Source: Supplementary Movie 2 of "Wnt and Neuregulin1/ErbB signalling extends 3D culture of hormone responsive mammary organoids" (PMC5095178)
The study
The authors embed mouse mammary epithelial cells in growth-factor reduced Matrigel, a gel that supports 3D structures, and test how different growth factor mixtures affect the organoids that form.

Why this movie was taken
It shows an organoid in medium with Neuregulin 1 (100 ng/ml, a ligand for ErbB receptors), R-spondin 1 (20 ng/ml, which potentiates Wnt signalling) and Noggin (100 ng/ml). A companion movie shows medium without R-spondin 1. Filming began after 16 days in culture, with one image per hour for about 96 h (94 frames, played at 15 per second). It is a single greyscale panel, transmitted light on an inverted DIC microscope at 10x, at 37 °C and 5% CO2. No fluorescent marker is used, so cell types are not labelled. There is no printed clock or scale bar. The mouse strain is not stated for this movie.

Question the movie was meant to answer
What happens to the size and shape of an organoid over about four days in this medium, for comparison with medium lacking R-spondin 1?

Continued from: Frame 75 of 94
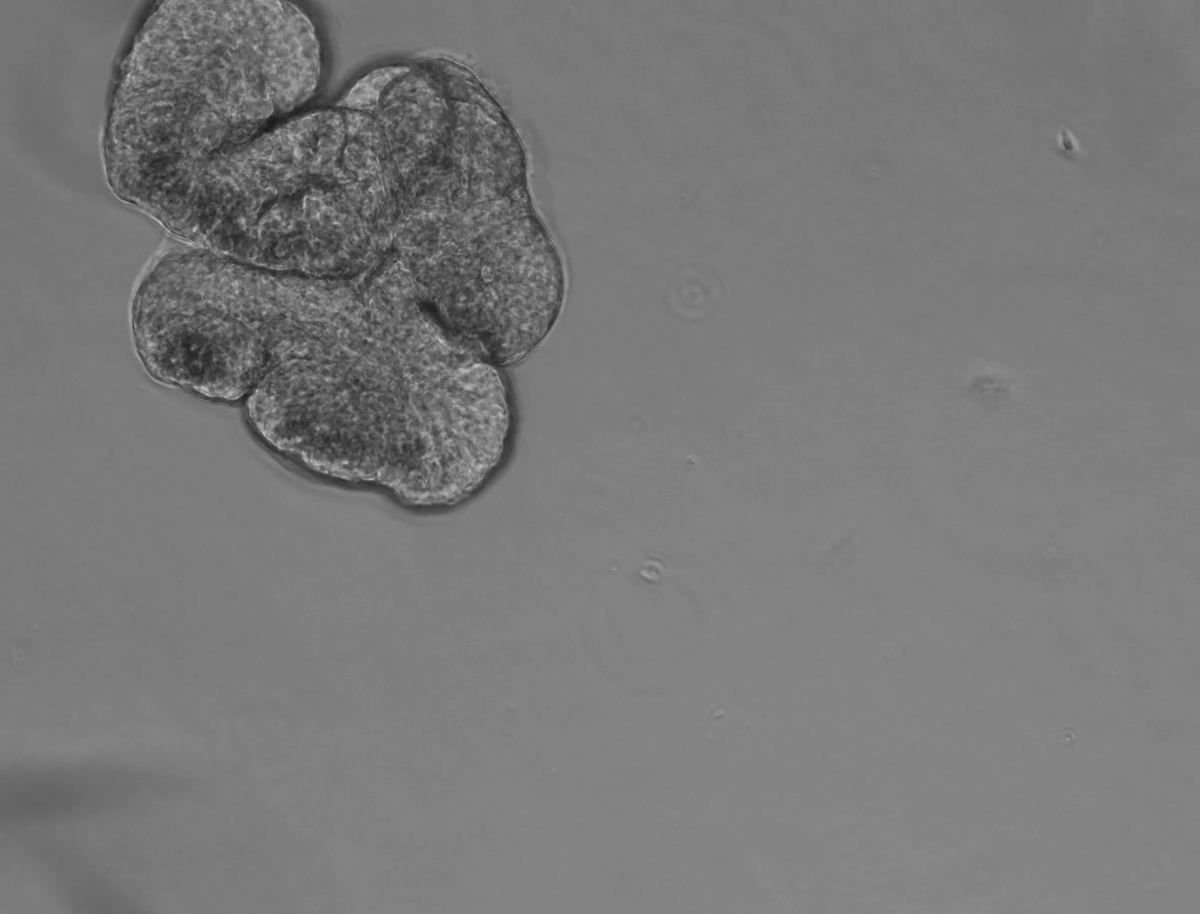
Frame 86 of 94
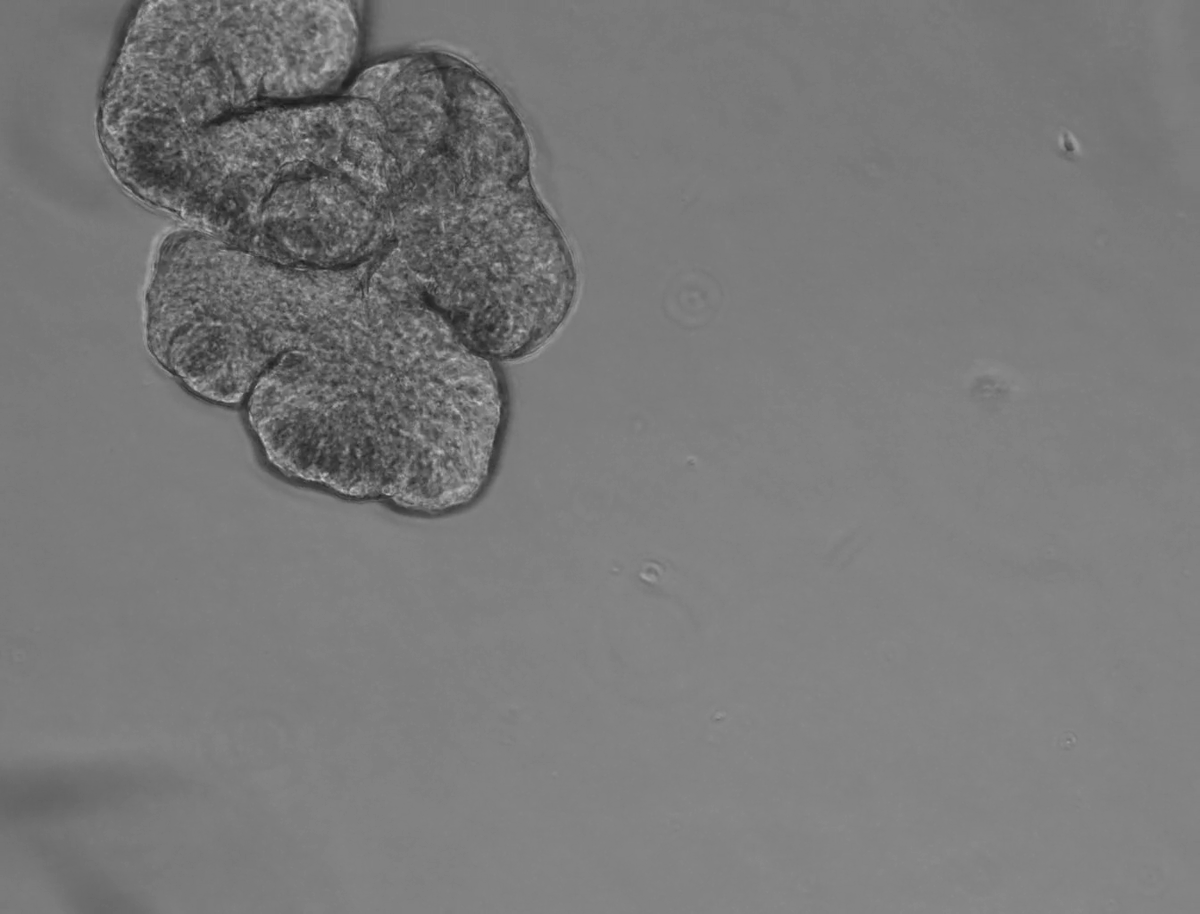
The organoid is now shifting tissue more than growing. Over about 11 hours its width rises roughly 3%, mostly because the right flank, nearly static for most of the movie, moves outward beyond the slight gel drift. Tissue in the right lobe and the lower-left lobe moves in the same direction by about the same amount, and the lower-left lobe's outer margin pulls in as the right flank moves out. A sway or tilt of the organoid therefore explains this better than new growth on the right. The upper-left branch keeps leaning inward until its visible end reaches the small lobe beside the central dome, closing the gap to a narrow cleft; contact here does not show fusion. Tissue on its outer flank travels more than twice as far toward the tip as tissue inside the bend, as outer-flank growth or simple pivoting would both produce.

The lower lobe's right side narrows, and the notch at its tip persists, still short of a branch. The lower-left lobe's margin is notched, smooths, then shows a slight notch again.

The central crease is almost straight midway, then arches and closes into a ring, while the small ring in the lower-left lobe sharpens again. Both could be buds seen end-on; rounded cavities or folds remain possible.

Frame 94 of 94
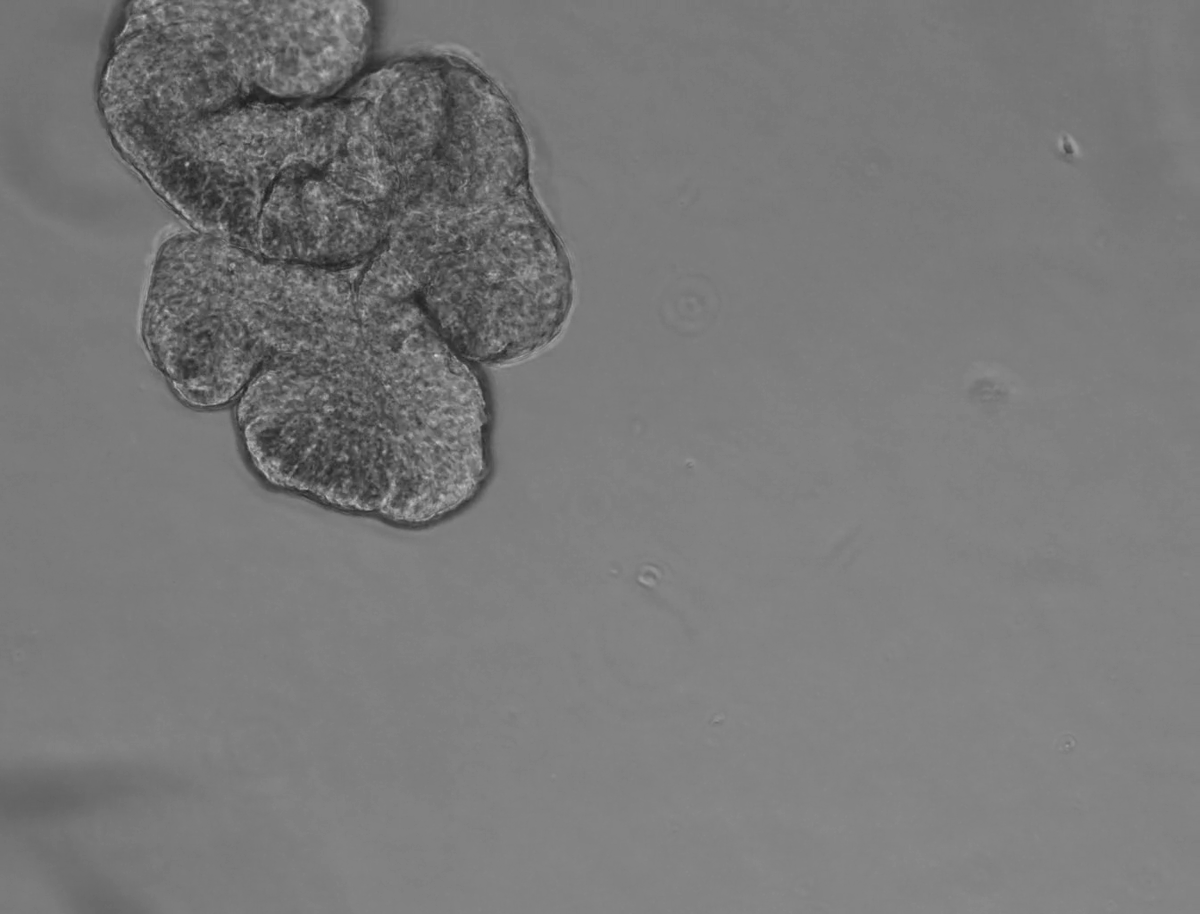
The organoid ends the movie still remodelling but barely widening: over these 8 hours, its width stays almost unchanged while the lower lobe advances slightly beyond the gel drift. That lobe also shifts toward its lower-left neighbour without widening, so part of its movement is probably tilting or pushing by connected tissue. A faint line now runs inward from its tip notch, perhaps a shallow fold, but no separate branch has formed. The right lobe and the lower-left lobe's tissue drift partly back together, so the right flank's recent advance was at least partly a temporary shift.

The upper-left branch keeps curling over the central tissue as its outer base flattens. The central ring becomes angular and indented at its top, while the lower-left ring blurs back into a dark patch. Both favour changing folds or overlapping buds over stable round cavities.

Across four days, this medium supported net enlargement, branch extension and folding of a cohesive epithelium, without collapse or a clearly opened lumen. How much of this depends on R-spondin cannot be told from one organoid in one medium.

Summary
Mammary epithelial cells in Matrigel form a cohesive tissue that grows by dividing and reshapes as cells rearrange without losing contact. Here Neuregulin probably drives growth through ErbB receptors, R-spondin amplifies Wnt signalling and Noggin blocks BMPs; the movie shows none of these signals directly.

At the start, the organoid is a compact cluster of lobes. Over the first day it enlarges unevenly, and the upper-left lobe elongates into a bud. By about 52 h this is a short, thick branch with a rounded tip, and the organoid is about 45% wider. Tissue well behind the branch shifts the same way, so tip extension is only part of the advance. Width then nearly plateaus, while outline area still rises. The branch now bends, its outer base bulging while its tip leans inward; by the end it curls over the central tissue. The lower lobe keeps advancing and becomes scalloped and notched, while internal contours, probably folds or overlapping buds, come and go. The right flank's outermost edge stays nearly still until a small late shift, which the lower-left lobe shares and which partly reverses. The epithelium remains cohesive, without collapse, cells entering the gel or a clearly opened lumen.

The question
In this medium the organoid grows and becomes more elaborately lobed. Its width rises about 45%, from frame 1 to frame 94, nearly all by frame 55. Its length rises at least 50%, a minimum because the image edge cuts off the branch from about frame 60. The visible outline area doubles: about 1.7-fold by frame 55, then more slowly. Shape changes from a compact cluster (frame 1) through bud extension (frames 25 and 55) to a bent branch and deeper clefts (frames 75 and 94).

The companion organoid, without R-spondin, also grows and keeps forming rounded buds, but its outline area rises only about 40%, levelling off in the last third, and no lobe extends into a long branch. The direction fits R-spondin sustaining growth. It is one organoid per medium, however, and the companion is probably larger at the start if magnification is the same, so the difference cannot be assigned to R-spondin without replicates. Volume is not measured in either.

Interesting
First, one side branches while the right flank's outer edge stays nearly still in the same medium. The difference is clear; its cause is not. Local Wnt supply, cell composition or gel stiffness could explain it. A Wnt reporter, EdU labelling and later staining for keratins 8 and 14 would compare the regions. Live imaging of embryonic mammary gland found that tips advance by directional cell migration, with differential motility and tip proliferation (PMC10300433), so tracking cells here would test whether migration contributes.

Second, the branch lengthens, then curls (frames 55–94). The bending is clear, and tissue on its outer flank travels farther than tissue inside the bend. Faster outer growth would do this, but so would pivoting; gel resistance or contractility could also bend it. Tracking labelled nuclei in 3D, with beads in gels of different stiffness, would separate these.

Third, the lower lobe's edge becomes scalloped and its tissue shows faint radial streaks (frames 75 and 94), while the neighbouring lobe repeatedly notches and smooths between about frames 66 and 88. Contractile myoepithelial cells might pull on the surface, but confidence is low: mouse mammary organoids contracted periodically in lactation medium and were relatively static without it (PMC7098375), and folding could look the same. Collective back-and-forth migration, seen in human mammary organoid branches (PMC10903482), is another possibility. Smooth muscle actin staining, imaging every few seconds to minutes, and ROCK or myosin inhibition would test this.

